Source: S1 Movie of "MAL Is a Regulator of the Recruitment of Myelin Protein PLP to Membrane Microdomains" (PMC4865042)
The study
The authors ask whether MAL, a regulator of polarized sorting in epithelial cells, affects the trafficking and membrane distribution of the myelin protein PLP. They use rat oligodendrocytes, the OLN-93 line and the human hepatic line HepG2, which has apical (bile canalicular, BC) and basolateral membranes separated by tight junctions.

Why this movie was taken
It is the control, HepG2 cells stably expressing PLP-eGFP (HepG2-PLP) without added MAL; HepG2 cells lack endogenous MAL. A companion movie shows cells with mCherry-MAL. The single grey-scale panel shows PLP-eGFP fluorescence (brighter means more PLP-eGFP). Cells were imaged two days after plating on a Nipkow confocal microscope at 37°C and 5% CO2, with cycloheximide (50 µg/ml). One image per minute; the sequence covers 9 min (10 frames). Three vesicles were each followed for 6 min with Fiji's manual tracker; coloured dots, and any coloured lines, are this overlay, not fluorescence. No scale bar or clock is visible in the frames checked.

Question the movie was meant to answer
Do PLP-eGFP-containing vesicles move in a clear direction relative to the BC, and if so, which?

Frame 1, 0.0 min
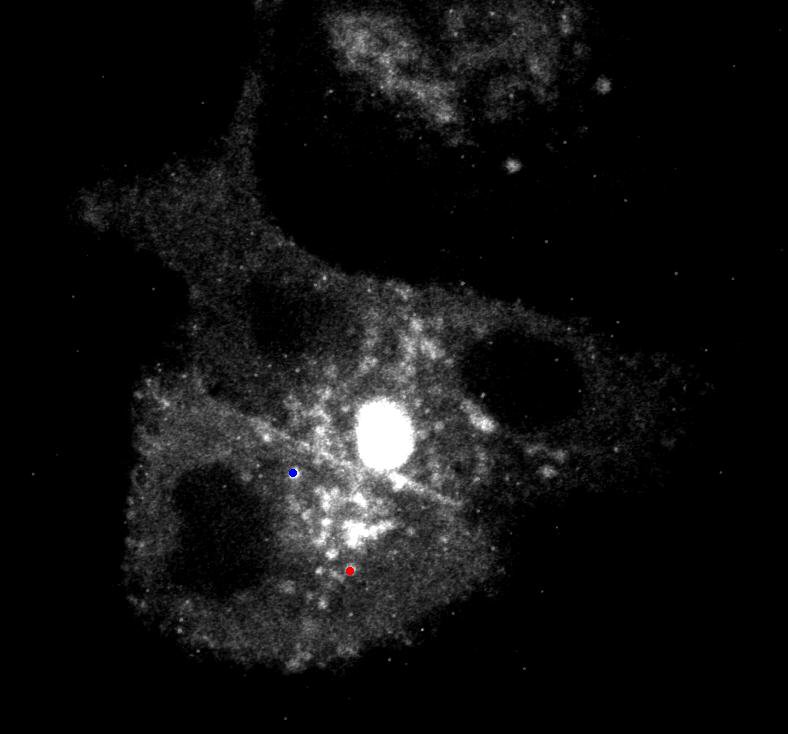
These HepG2 cells have polarized around a shared bile canaliculus (BC), the apical lumen that hepatic cells build between neighbours and seal with tight junctions. The intensely bright oval where the cells meet is most likely this BC. One PLP-eGFP-rich contact line passes its edge and marks lateral membrane between the lower cell and its neighbours. On the other side of this contact lie two dark, PLP-poor nuclei with no membrane resolved between them, so two or three cells may share the lumen.

PLP, a four-pass membrane protein, is made in the ER and leaves the Golgi in vesicles. In hepatic cells, many apical proteins first reach the basolateral surface and then cross the cell by transcytosis (PMC3090389); others go directly, and subapical endosomes sort and recycle cargo. Cycloheximide stops new synthesis, so the movie should mainly follow PLP already made, and asks whether its carriers head toward or away from the BC without MAL.

At the start, PLP is already strongly concentrated at the probable BC, so its accumulation there does not require MAL. The BC signal is saturated, so small gains or losses there would be missed. Puncta and larger clusters crowd around it, probably endosomes and Golgi, while the outer surface is dim. Two tracked vesicles lie in the lower cell, about 1.8 and 2.5 BC widths from the BC's centre; one frame cannot show their direction.

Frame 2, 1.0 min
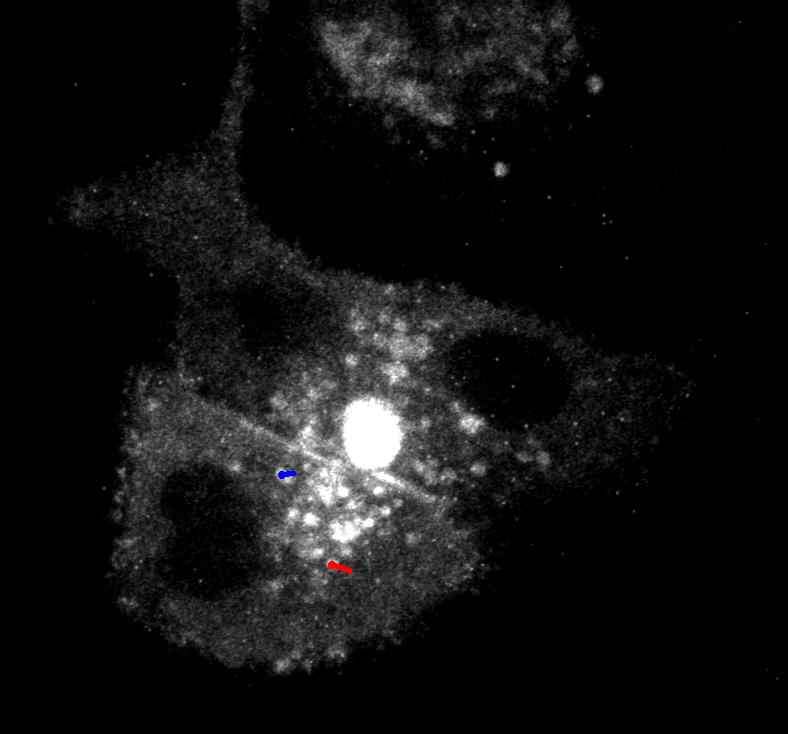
The PLP-eGFP carriers make little net progress toward or away from the BC in this first minute. Both new tracks point the same way, but the BC, nuclei and cell edges shift that way too, so most of the displacement is drift of the whole field. Measured against the BC, the vesicle nearer the lateral membrane has hardly moved, and the one deeper in the lower cell has moved only slightly closer, within tracking error. Pausing would be ordinary: membrane carriers typically alternate short motor-driven runs on microtubules with tethered or jiggling phases, and one image per minute can miss fast runs that reverse.

Around the BC, the PLP-rich clusters in the lower and upper cells now resolve into rounder, separate puncta, and the lateral membrane line looks more continuous. Endosomes may be rearranging, but a small focus shift could produce both changes, so they do not establish budding or delivery. The BC remains saturated.

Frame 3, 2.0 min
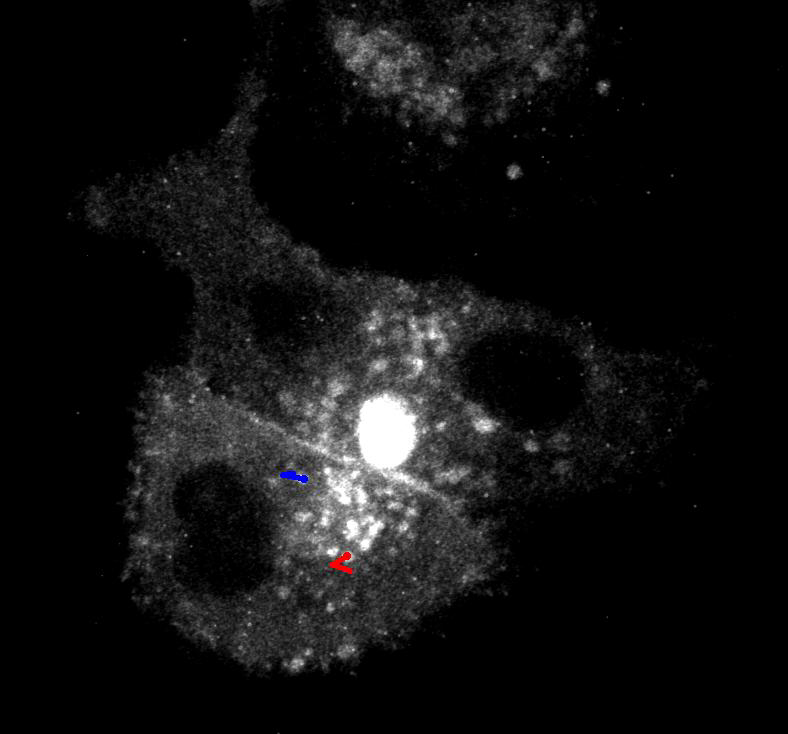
The tracked PLP-eGFP carriers still creep rather than run. The whole field has drifted back, carrying BC, nuclei and cell edges together, so the sharp turn in the deeper vesicle's track is mostly drift, not a motor reversal. Relative to the BC, this vesicle has come closer by about a tenth of the BC's width, its second small step that way. The vesicle nearer the lateral membrane has shifted by a similar amount, mostly along the BC's flank, with almost no gain in closeness. Two small steps hint at inward movement for one carrier, but remain near tracking error.

In the lower cell, the subapical PLP pool keeps its place beside the BC while its separate round puncta now look more clumped and elongated; the upper cluster is also rearranged. Endosomes touching, fusing or extending tubules could do this, as could a focus change, and one-minute sampling cannot separate them. No delivery into the saturated BC is visible.

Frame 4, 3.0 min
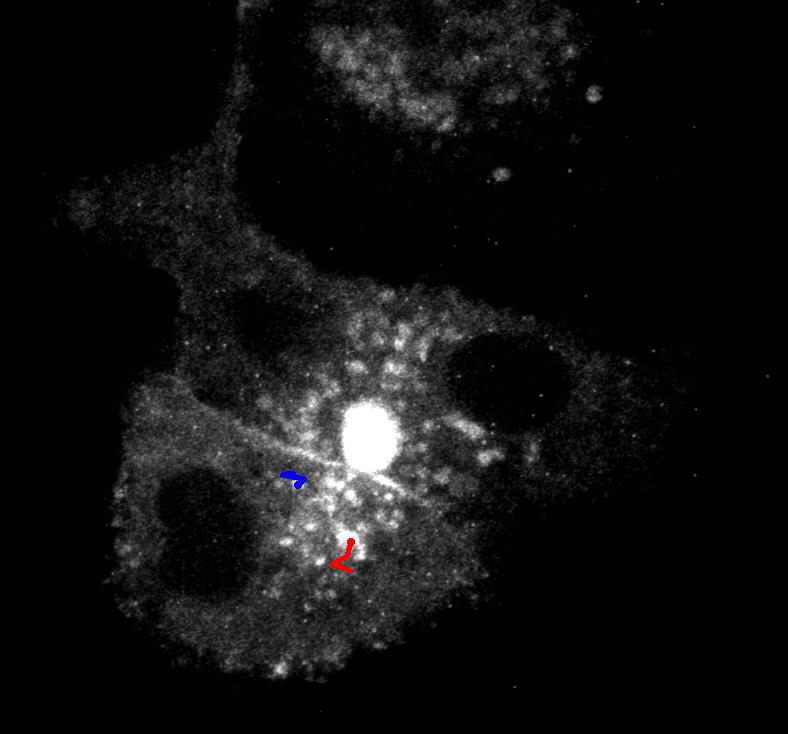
The deeper PLP-eGFP carrier in the lower cell makes its first convincing run toward the BC. With the field's drift removed, it has come closer by roughly 0.4 of the BC's width, well beyond its earlier small steps. A bright punctum beside it kept its place relative to the BC, so the cell did not simply shift as a whole. A short microtubule-based run would fit, though speed between frames is unknown.

The carrier now lies on a compact, PLP-rich cluster still short of the BC, so it has approached subapical endosomes rather than the apical membrane. It may have docked or fused there, but in such a crowd the manual track could also have jumped to a neighbour.

The vesicle near the lateral membrane also edges closer to the BC, by only about 0.15 of its width; its track seems to turn back because the cells drifted. Both carriers now favour inward movement, without visible delivery and without MAL.

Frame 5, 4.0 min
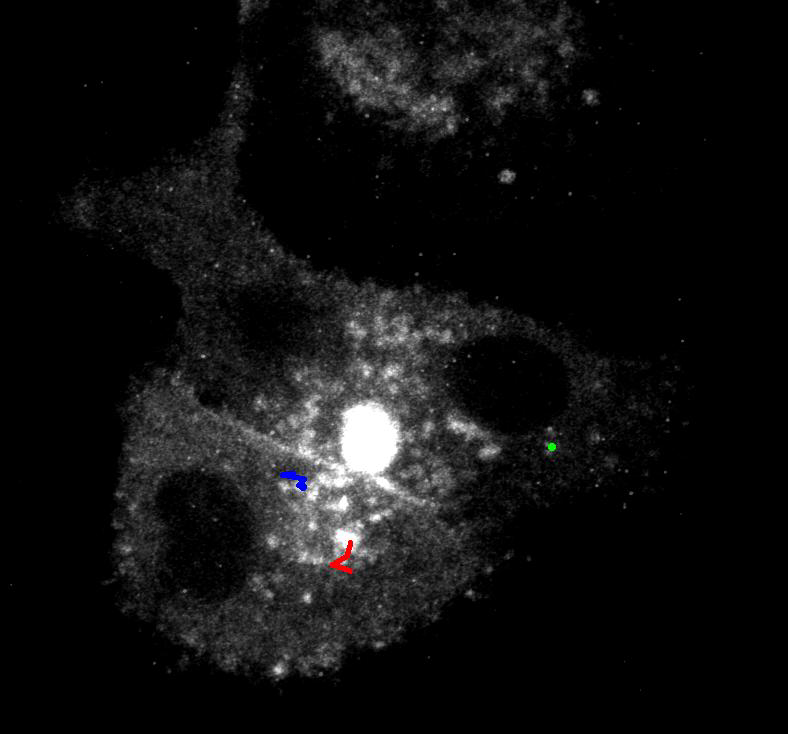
The PLP-eGFP carriers return to slow, local movement after the inward run. The vesicle near the lateral membrane gains less than a tenth of the BC's width, within tracking error. The deeper carrier's track gains no new point, so it cannot be called paused. The compact cluster it reached holds its place and stays bright, consistent with docking or fusion at an endosome but equally with the carrier being lost in the crowd. Beside this cluster, PLP-rich spots now line up toward the lateral membrane, possibly along a microtubule or as an endosomal tubule, though chance alignment or focus could do this.

Tracking starts on a third carrier in the right-hand cell, beside the nucleus and over three BC widths from the BC's centre, so a directed journey should stand out. A nearby punctum slightly closer to the BC has disappeared; it may be the same vesicle having moved outward, or one that left focus.

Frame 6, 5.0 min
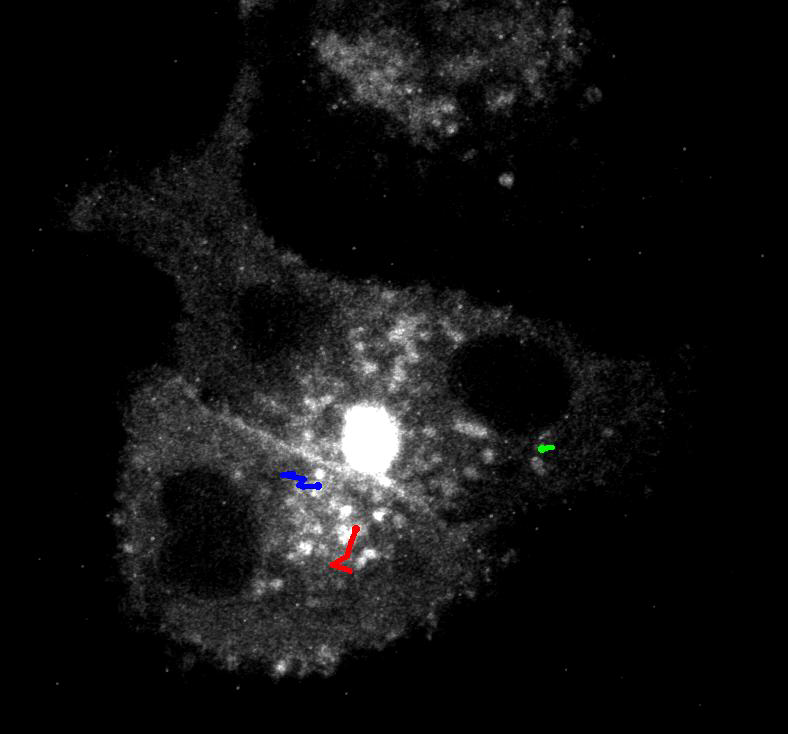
All three tracked PLP-eGFP carriers now move closer to the BC, and because the BC and nuclei barely shift, field drift explains little of it. Relative to the BC's width, the carrier near the lateral membrane gains about 0.2, the deeper one about 0.25 (over two minutes, since its track gained no point at 4 min), and the right-hand one about 0.2. Each gain is modest and none reaches the apical membrane, but agreement between carriers on different sides of the BC favours inward transport, probably along microtubules, without MAL.

The compact cluster in the lower cell has become less bright, with separate PLP-rich puncta now visible around it. Its endosomes may have dispersed, or the focal plane may have changed. The deeper carrier's renewed movement weakens the idea that it had docked there for good, provided the tracker kept the same vesicle. The spots lined up toward the lateral membrane have also disappeared as a row, so any tubule was short-lived.

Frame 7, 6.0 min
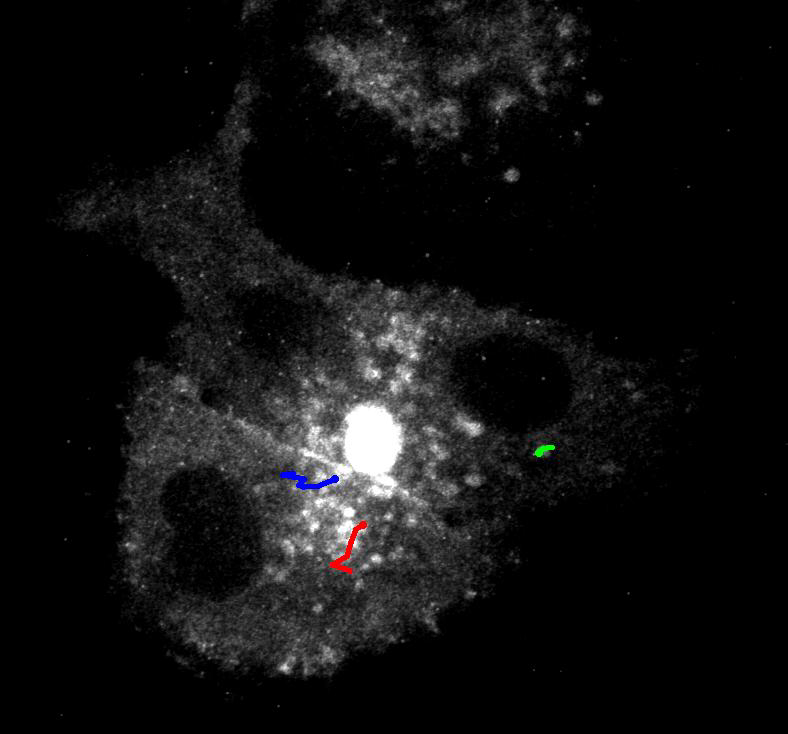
The PLP-eGFP carriers keep moving inward, most clearly the one near the lateral membrane. With a slight field drift removed, it comes closer to the BC's centre by about 0.3 of the BC's width, its largest step so far, while the deeper and right-hand carriers each gain only about 0.1, within tracking error. Over six minutes, the carrier near the lateral membrane has approached by roughly 0.8 BC widths and the deeper one by about 1.0, mostly since 2 min. Stop-and-go transport on microtubules would fit, and these two carriers make the approach without MAL.

The leading carrier is now less than half a BC width from the BC's edge, close to where lateral membrane meets it. It may be entering subapical endosomes or heading for the lateral membrane itself; no fusion is visible.

Around it, PLP-rich puncta in the lower cell are rearranged again, and several bright ones have faded, through movement or focus. The elongated PLP-rich structure beside the right-hand nucleus persists, so not every compartment is this mobile.

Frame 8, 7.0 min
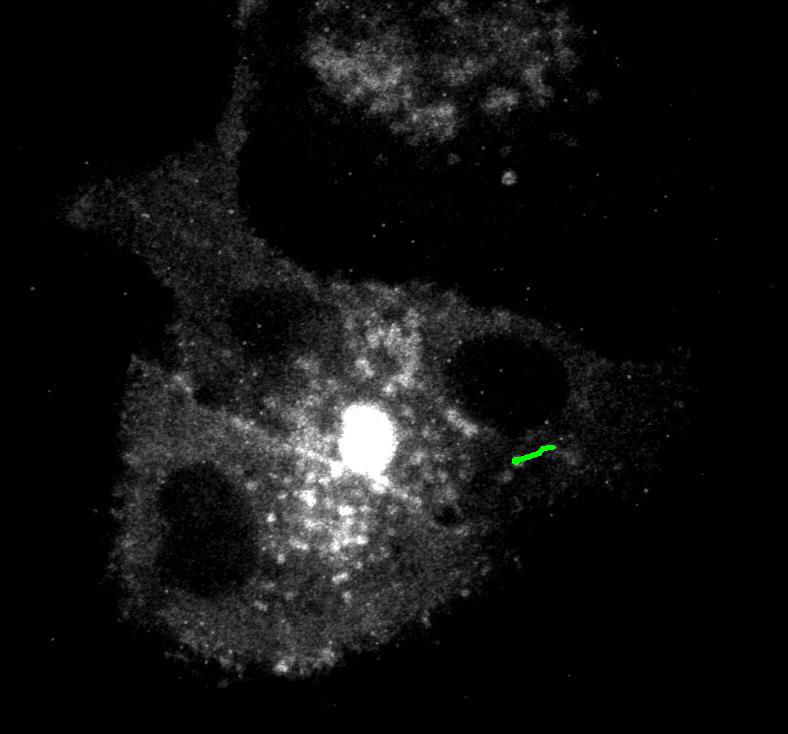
The PLP-eGFP carrier in the right-hand cell makes its clearest run toward the BC. After subtracting a small drift shared by the BC and nuclei, it comes closer by about 0.3 of the BC's width, its largest step so far, bringing its gain since 4 min to roughly 0.6. It remains more than two and a half BC widths from the BC's centre. A slow start followed by a longer, similarly aimed step is hard to explain by random jiggling, and probably reflects intermittent motor transport on microtubules, again without MAL.

The two lower-cell tracks end because their six-minute follow-up is complete, so their disappearance is not evidence of fusion or delivery. A PLP-rich spot where the lateral membrane meets the BC looks somewhat brighter, but it was already there, so it cannot be identified as the arriving carrier. Subapical puncta in the lower cell look sharper and rearranged, through movement or focus, while the elongated compartment beside the right-hand nucleus stays in place.

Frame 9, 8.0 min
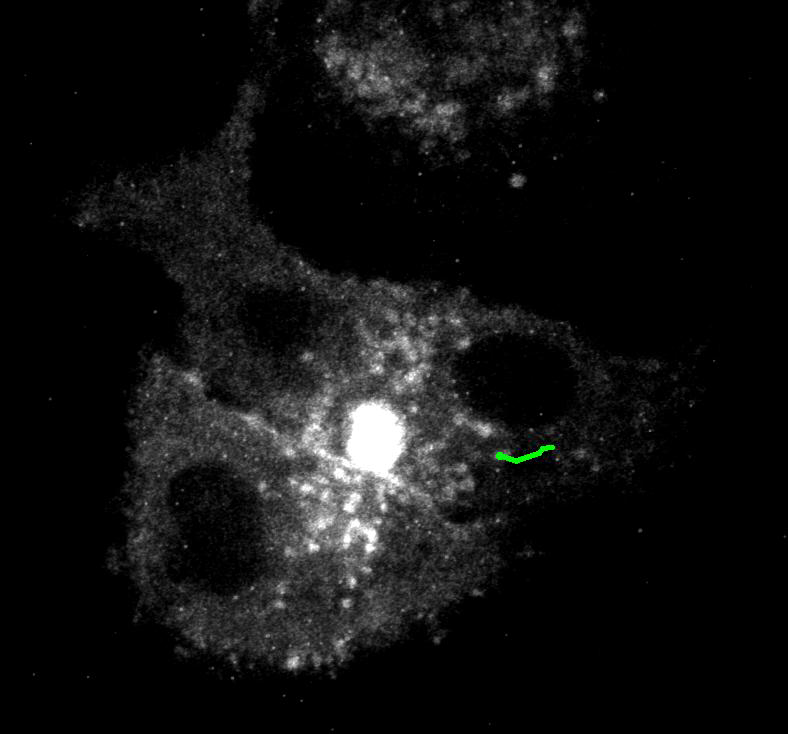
The PLP-eGFP carrier in the right-hand cell makes its largest step yet toward the BC. The BC, the nuclei and the elongated PLP-rich compartment beside the right-hand nucleus drift the opposite way, so drift hides part of this run. With it removed, the carrier comes closer by about 0.4 of the BC's width, or roughly one width since 4 min. It still lies more than two widths from the BC's centre. Its last three steps lengthen along a similar heading, which suggests sustained motor transport, probably on microtubules, through cytoplasm between nucleus and BC, without MAL.

In the lower cell, the crowded subapical puncta give way to fewer, more separate spots, some joined in a bright arch and others trailing away from the BC. The arch could be a tubular endosome or several touching vesicles. The lateral membrane also looks crisper, so a focus change may contribute, and neither fusion nor delivery can be inferred.

Where the lower and right-hand cells meet, a PLP-poor slit becomes darker and longer. The contact may be opening there, or a vacuole may be swelling beside it.

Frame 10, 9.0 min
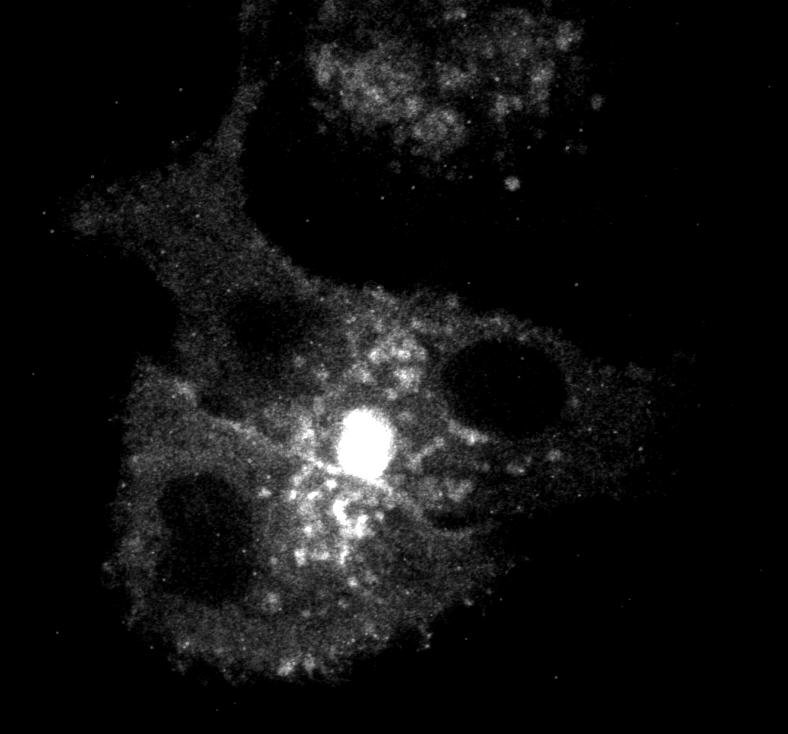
The PLP-eGFP pool stays centred on the BC, but the right-hand carrier's last step cannot be read. Its track has ended after only about four minutes of visible overlay. After the shared drift of BC and nuclei is removed, a faint punctum sits near its last position, consistent with a pause. A brighter one lies about half a BC width farther out, which would mean backward movement or a different vesicle previously hidden by the track.

In the lower cell, the arch has given way to a thick, curved PLP-rich structure nearer the BC by almost half its width. It spans the sites of the arch's top and of a bright pair of puncta beside it, so endosomes may have touched or fused, or the arch may have moved and reshaped; one frame cannot decide. An elongated PLP-rich structure between the BC and right-hand nucleus is more distinct, perhaps a tubule, though focus could contribute. The PLP-poor slit between the lower and right-hand cells is longer still and rimmed by PLP in line with the lateral contact, which favours an opening contact over a vacuole without excluding it.

Overall, the three selected carriers made net, intermittent progress toward the BC without MAL, probably along microtubules. Delivery into the saturated apical membrane was never visible, and three tracks cannot represent all PLP traffic.

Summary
HepG2 cells deliver apical proteins to a bile canaliculus (BC) they share, either directly or by transcytosis from the basolateral surface, often through subapical endosomes. With cycloheximide blocking new synthesis, this movie should mainly show PLP-eGFP already made. From 0 min, PLP is concentrated at the probable BC and in surrounding puncta, without MAL; the outer surface is dim.

The two lower-cell carriers crept until 2 min. The deeper one then ran inward by about 0.4 BC widths (2–3 min), and the one near the lateral membrane took its largest step at 5–6 min, ending close to the BC's edge. By 6 min they had gained about 1.0 and 0.8 widths respectively. The right-hand carrier gained about one width between 4 and 8 min, most of it after 6 min. This stop-and-go motion probably reflects motors on microtubules. Meanwhile the subapical puncta kept rearranging, through endosome movement, contact or fusion, with focus changes possibly contributing. Delivery into the saturated BC was never seen.

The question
Partly answered: the three tracked PLP-eGFP carriers made net progress toward the BC without MAL. The best evidence is the deeper carrier's run at 2–3 min, the agreement of all three at 5 min, the lateral carrier's step at 6 min and the right-hand carrier's runs at 7 and 8 min, measured after subtracting drift. Early steps are near tracking error. In the companion movie with MAL, the three tracked vesicles instead end farther from the brightest compartment, by roughly 0.6–0.8 of its width.

Inward bias for the whole population is not shown, since the vesicles were chosen and followed by hand, and PLP-eGFP in the cytoplasm around the BC shows no clear net shift toward it over 9 min. One-minute sampling may also mix up neighbours, especially where the deeper track crosses a cluster that was already there. The third overlay is visible for only about 4 min, and its position at 9 min is ambiguous. Whether carriers fuse with the BC, or which route they follow, remains open. Lacking MAL does not mean lacking its relatives: HepG2 cells express MAL2, needed for their transcytosis and able to associate with PLP in an oligodendroglial line (PMC3090389), and plasmolipin (PMC8743267). Either could support inward traffic here.

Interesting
1. A PLP-poor slit develops where the lower and right-hand cells meet: faint by 5 min, a small round hollow at 7 min, then darker, longer and rimmed by PLP at 8–9 min. It lies along the contact line, so an opening contact is my first guess; a vacuole or, less likely, a new lumen remains possible. I am fairly sure it enlarges, unsure what it is. Test with z-stacks, fluid-phase dextran and ZO-1 or MRP2 staining.

2. The elongated PLP compartment beside the right-hand nucleus persists from 0 to 9 min while the lower-cell puncta rearrange. It may be Golgi or a slow endosomal store. Persistence is clear, identity is a guess. Test with Golgi, Rab11 and LAMP1 markers, and photobleaching to measure exchange.

3. PLP-rich spots persist along the lower cell's outer edge, facing away from the BC. They could be membrane folds or sites where PLP is internalized for transcytosis. Confidence is low for function. Test with a membrane dye, clathrin labelling and antibody uptake against surface PLP.

